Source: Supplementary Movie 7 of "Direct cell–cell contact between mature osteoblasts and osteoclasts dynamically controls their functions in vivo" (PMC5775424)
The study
The authors use intravital two-photon microscopy of skull bone in living, anaesthetised mice to film bone-forming mature osteoblasts and bone-resorbing mature osteoclasts together, and ask how the two cell types are arranged and how they relate to each other, with and without intermittent parathyroid hormone (PTH).

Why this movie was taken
It is the control condition (no PTH) in a set comparing bone-resorbing activity with mice given PTH for 1, 3 or 6 weeks. Female Col2.3-ECFP/TRAP-tdTomato mouse, injected under the skin with the probe pHocas-3 daily for 3 days. Cyan: mature osteoblasts (ECFP). Red: mature osteoclasts (tdTomato). Green: pHocas-3, which fluoresces in acidic surroundings and reports local sites of bone resorption. Blue: bone (second harmonic signal). Single panel, one visual field; each image is a maximum-intensity projection of a stack (3 µm steps, 50-150 µm below the skull surface), taken every 5 min, so some movie frames may repeat. The printed clock runs from 0:00:00 to 4:00:00 (h:min:s). Scale bar 50 µm.

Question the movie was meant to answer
In untreated bone, where is the acid signal relative to the osteoclasts and osteoblasts, and does it or the cells change over 4 h?

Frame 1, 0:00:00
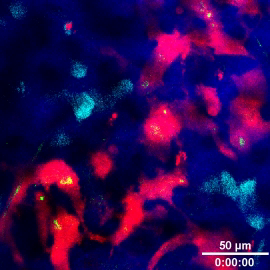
Skull bone is remodelled by two opposing cell types on its inner, marrow-facing surfaces. Osteoclasts, large multinucleated cells of the macrophage lineage, seal onto the mineral and pump protons through a V-ATPase into the gap beneath, dissolving mineral so that enzymes such as cathepsin K can digest the collagen. Osteoblasts lay down new matrix. TRAP-tdTomato marks osteoclasts whether or not they are resorbing, so pHocas-3, a probe of this type being anchored to bone mineral and lit by low pH, is needed to show where acid is actually released. This untreated mouse gives the baseline for PTH.

At the start, osteoclasts dominate, as rounded bodies and long, branched cells joined by thin processes, some curving around dark spaces that are probably marrow cavities. The acid signal occupies only small patches within or at the edges of some osteoclasts, such as the arched cell and its neighbour below, while much of their area lacks it. Resorption therefore appears focal, although in a projection some spots could be acidic vesicles carrying internalised probe. Osteoblasts sit in sparse groups, mostly apart from osteoclasts and without clear acid signal; one small spot has both reporters touching. Faint thread-like signal outside cells may be background.

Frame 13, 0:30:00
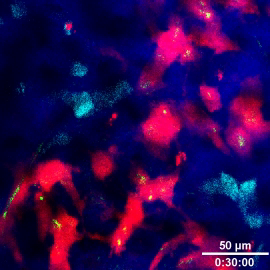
Osteoclasts are switching acid release off in one place and on in others within half an hour. The arched cell's large pHocas-3 patch holds for about 10 minutes, drops sharply by 15 and is almost gone by 30, while the cell draws in that shoulder and leaves a thinner arm. It has probably broken its seal and let the acid disperse; mineral-bound probe would then go dark without leaving. Transport of an acidic vesicle out of view is an alternative.

Meanwhile the oblique branched osteoclast gains bright spots along its body and lower end, mostly after 10 minutes, and a small acid-positive lobe appears at its upper end. The large osteoclast farther up also extends lobes carrying new signal. The patch in the cell below the arch persists, so the fading is local rather than general bleaching.

Osteoblasts stay in place and show no clear acid signal, so their environment appears not to be acidified.

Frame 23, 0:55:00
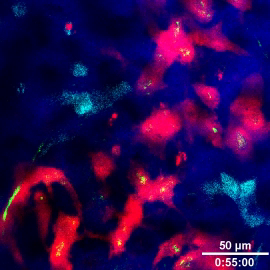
Individual osteoclasts keep relocating acid release while osteoblasts hold their positions. Below the arch, the patch at the osteoclast's upper edge fades from 0:30 and is almost gone by 0:40. Signal meanwhile builds lower in the same cell, nearly 20 µm away. Mineral-bound probe cannot travel that far, so the cell has probably ended one acid compartment and opened another, although moving vesicles of internalised probe could look similar. The upper-right osteoclast's bright spot also shuts down, between 0:30 and 0:40, and a dark gap then parts its rounded body from the wedge-shaped osteoclast beside it.

The arched osteoclast spreads from a bulky body into a smooth band around the dark space. Along its outer flank, a broken streak becomes a bright, continuous line by about 0:45, probably an acidified bone surface seen edge-on. This brightening argues against bleaching as the cause of the losses. Near the lower edge, another osteoclast thickens from a slender arc and gains a focal spot.

Osteoblasts show no clear acid within them; the faint streak near one dim osteoblast lies beyond the arched cell and remains ambiguous.

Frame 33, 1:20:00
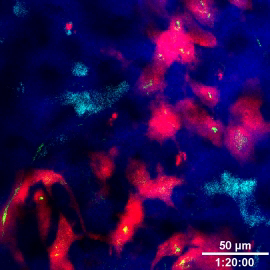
Osteoclasts continue to stop and start acid release locally, and one cell now does both. In the oblique branched osteoclast, the patch in the upper lobe holds until 1:00, weakens from 1:05 and is mostly gone by 1:15. Near its lower end, the terminal spot fades after 1:10 while signal returns about 11 µm up the cell, at the same place that had lit briefly around 0:20. A dark interval followed by signal at the same point fits renewed acidification of one patch of mineral better than a travelling vesicle, though vesicles filling there remain possible.

Shape changes faster than position. Below the arch, the osteoclast pulls in its broad shoulder between 1:05 and 1:10, leaving a pointed top, and its acid signal drops by 1:20. The acid-poor, wedge-shaped osteoclast against the large one withdraws a tapered process by over 20 µm, so motility does not require resorption. Along the arched cell, the flank line thins and breaks, losing about half its signal, so that putative edge-on acidified surface is unstable.

Osteoblasts remain in place, without clear acid signal.

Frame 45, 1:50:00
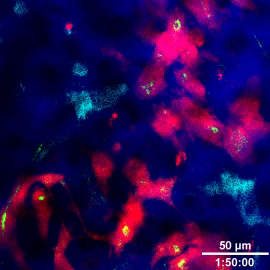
Osteoclasts are moving and switching acid release on and off, and one cell now links the two. The small elongated osteoclast below the large upper one shifts roughly 15 µm toward it. Its old pHocas-3 spot weakens by 1:35, and a new one appears at its leading end by about 1:45, over 20 µm from the first. It has probably released one attachment and acidified fresh bone, though a carried vesicle could contribute.

Other sites persist and grow. The spot at the top of the large osteoclast becomes a ring several micrometres across, a patch grows in its lower lobe, and the spot low in the oblique cell broadens. Such size favours a sealed resorption compartment over ordinary small vesicles, although a large vacuole is possible. The slender osteoclast inside the arch brightens its one acid spot, while the bulkier neighbour below the arch narrows and goes acid-dark by 1:25.

The wedge-shaped osteoclast shrinks to a knob against the large one, and the large rounded osteoclast contracts. A small lobe separates from the smaller round osteoclast by 1:30, by fission or because its bridge is too thin to see. Osteoblasts stay put, with no clear acid signal.

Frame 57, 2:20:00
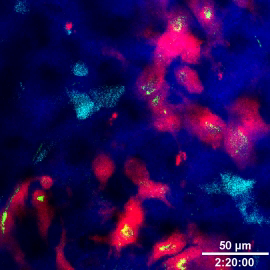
Osteoclasts are now dismantling thin connections while enlarging or reusing acid sites. In the upper-right osteoclast, pHocas-3 signal that had been weak since about 0:40 returns from 2:00 within about 1 µm of where it first shone. The cell probably kept or regained its place on that patch of bone and resumed acid release; a wandering vesicle would be unlikely to stop at the same point.

The long process between the oblique branched osteoclast and the arched one fades from 2:00 and is no longer visible by 2:05, leaving a short stump. It probably broke or retracted, though thinning below detection is possible. The arched cell also withdraws its free arm, leaving a small rounded body at the end.

The acid patch in the oblique cell widens into a ring roughly 10 µm across, and the ring atop the large osteoclast broadens but dims, which supports spreading compartments. The large osteoclast's lower lobe pushes downward to the shrinking large rounded cell, and a second acid patch lights in this new bridge by 2:15–2:20. In the small elongated osteoclast, the recent spot thins to weak specks as the cell rounds up. Osteoblasts hold position without clear acid signal.

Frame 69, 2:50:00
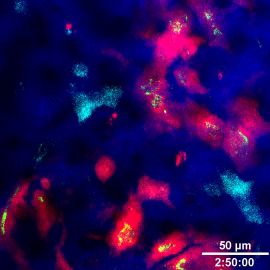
Osteoclasts are enlarging established acid sites and opening new ones beside them. In the upper-right osteoclast, a second pHocas-3 spot appears about 15 µm from the first by 2:25 and grows until 2:45, while the first dims. Because the two coexist, the cell probably acidified a second site rather than carrying one vesicle across. In the chain below the large osteoclast, a small patch spreads into a mottled ring, and the large rounded osteoclast shrinks to a thin mass continuous with the chain, by fusion, retraction or overlap in projection. The oblique cell's ring broadens into a larger patch. At the far right, diffuse signal sharpens from 2:25 into a curved line, perhaps the rim of a resorption compartment or a bone surface seen edge-on.

Retraction can accompany a short burst of acid. In the upper part of the oblique cell, beside its rounded upper lobe, a streak appears at 2:25–2:30, peaks at 2:40 and is gone by 2:50, as the lobe shrinks to a tip and disappears. The lobe was probably drawn into the body, though movement out of the imaged depth is possible. In the slender osteoclast inside the arch, the acid spot shrinks.

Osteoblasts change outline slightly but keep their positions, without clear acid signal.

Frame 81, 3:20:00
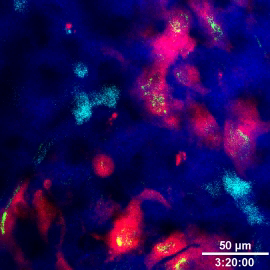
Osteoclasts are pulling in cytoplasm while acid release passes between neighbouring sites. The broad lobe joined to the top of the oblique osteoclast narrows steadily from 2:55, leaving a thin, curved process. Its contents probably drain into the body, which becomes slightly fuller, though it could be a separate touching cell or be leaving the imaged depth. In that body the broad pHocas-3 ring fades while a compact spot brightens about 10 µm lower, close to where the cell's terminal spot shone during the first hour. The cell has probably moved proton release back to that edge, so losing the upper lobe does not stop acidification below.

Elsewhere, the patch in the osteoclast beside the far-right cell fades from 2:55 and is gone by 3:15, and the spot in the slender osteoclast inside the arch disappears by 3:00. The small round osteoclast, now without its stalk, gains a faint spot, too small to distinguish a resorption compartment from vesicles. In the upper-right osteoclast the first site goes dark while the second lengthens, and the chain's mottled patch persists.

Osteoblasts reshape slightly in place, without clear acid signal.

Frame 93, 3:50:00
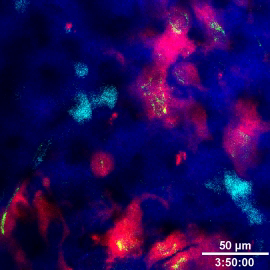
The osteoclast beside the far-right cell is now retreating, after its acid site had already shut down by 3:15. It shrinks from a broad body to a dim, tapered remnant with well under half its 3:20 area, drawing back from its neighbour. That order suggests it stopped pumping acid, lost its seal and then withdrew, although sinking out of the imaged depth could add to the dimming. In the far-right cell the curved pHocas-3 line weakens gradually and by 3:50 is only faint specks, so this site is also closing without the cell leaving. Meanwhile that cell's dim lower tip has advanced to within a few micrometres of the osteoblast group, and looks close to touching in projection.

Other sites are maintained. In the chain osteoclast a compact spot at the lower edge of the mottled patch brightens, while atop the large osteoclast the signal again traces a ring, strongest along its lower rim. The arched cell's flank line persists but dims, and the oblique cell keeps its basal spot even as its curved process thins to a thread.

The small round osteoclast's acid spot peaks around 3:35 and then weakens. Osteoblasts hold position without clear acid signal.

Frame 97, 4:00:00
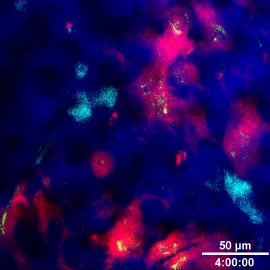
Osteoclasts are still rearranging acid release at the subcellular scale as recording ends. In the upper-right osteoclast, the long pHocas-3 streak weakens and is partly broken by 4:00 while a compact spot brightens at its lower end, probably because proton release is shifting within the attached area, though acidic vesicles could contribute. The far-right osteoclast, whose curved line has now faded, lights a small new spot on its lower flank from 3:55, roughly 14 µm away, so it has not stopped acidifying altogether. The osteoclast curled beside the chain reduces its short acid line to scattered specks by 4:00. The ring atop the large osteoclast, the chain's edge spot and the oblique cell's basal spot hold, so neighbouring sites are not synchronised.

Osteoblasts keep their positions and show no clear acid signal.

Over 4 h in this untreated field, acid signal has been patchy and mostly confined to parts of osteoclasts, with sites lasting from minutes to hours and some going dark and relighting at the same place, while osteoblasts hardly moved. TRAP reporter therefore marks more cell area than is acidifying at any moment; whether PTH changes that needs the treated mice.

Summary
Osteoclasts dissolve bone by pumping protons into sealed spaces against the mineral, and pHocas-3 reports that acidity, while the TRAP reporter marks osteoclasts whether or not they are resorbing. In this untreated mouse, acid was patchy and often changed faster than the cells travelled. The arched osteoclast's large patch was almost gone by 0:30, while its flank line was bright by 0:45, roughly halved by 1:25 and lasted, dimmer, to 4:00. Some sites were reused: the upper-right osteoclast's first spot shone at 0:00-0:30, was weak from 0:40 and relit at 2:00 at the same place, before a second site opened there at 2:25. The oblique osteoclast grew a ring about 10 µm across by 2:20, then shifted acid back by 3:20 to a compact spot near its earlier terminal site, which lasted to 4:00. The large osteoclast's lower lobe enlarged one patch from about 1:30, and a second lit below it from about 2:15. Other sites closed, including the one beside the far-right cell by 3:15, before that cell drew back. Osteoclasts also extended, retracted and lost thin bridges, probably as they detached and reattached. Osteoblasts reshaped in place. Retraction and sinking out of depth can look alike, and small stationary TRAP-positive bodies also dimmed, so some late fading of thin processes may be bleaching.

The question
Acid lies mainly within or along the edges of osteoclasts, occupying only a few per cent of TRAP-positive area at any moment, and osteoblasts show no clear acid signal (0:00, 0:55, 2:20, 3:20, 4:00). A few faint streaks outside osteoclasts are ambiguous. Over 4 h the sites appear, enlarge, shift, fade and sometimes relight, some within minutes and some lasting hours, without a steady overall decline. Osteoclasts change shape markedly, whereas osteoblasts largely hold position. Earlier intravital work divided osteoclasts into firmly attached resorbing cells and moving non-resorbing cells (PMC6443987); here one small cell moved about 15 µm with acid signal before and after. The movie answers clearly where acid lies in this field and that it changes. It answers only partly whether every spot is resorption, because projection hides depth and acidic vesicles could contribute. One field cannot show the effect of PTH.

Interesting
1. The far-right osteoclast's lower tip advances toward the osteoblast group, from nearly 20 µm away at 0:00 to within a few micrometres by 3:20. Its acid line weakens from about 3:20 and is faint specks by 3:50, yet a small new spot lights on its lower flank at 3:55-4:00. Contact might suppress resorption, but the line also strengthened during the approach and the new spot argues against full shutdown. Confidence is low: it is one case, in projection. Test with single optical sections and acid measured before and after many contacts.

2. Acid sites go dark and relight within about 1 µm, in the upper-right osteoclast (0:40 to 2:00) and at the oblique cell's lower site (0:20 and 1:10). Proton release may pause while the cell stays over the same mineral, or the cell may reseal there. Confidence in the reuse is good, in its cause low. Test with an actin reporter for the sealing zone, finer depth steps and V-ATPase inhibition, which would also show whether the rings at 2:20 are compartments or large vacuoles.

3. Small TRAP-positive bodies, including the one touching osteoblast signal near the upper left, barely move for 4 h while larger osteoclasts remodel. They could be cell fragments, debris or fission products. Persistence is clear, identity unknown. Test with nuclear and viability markers and longer tracking.

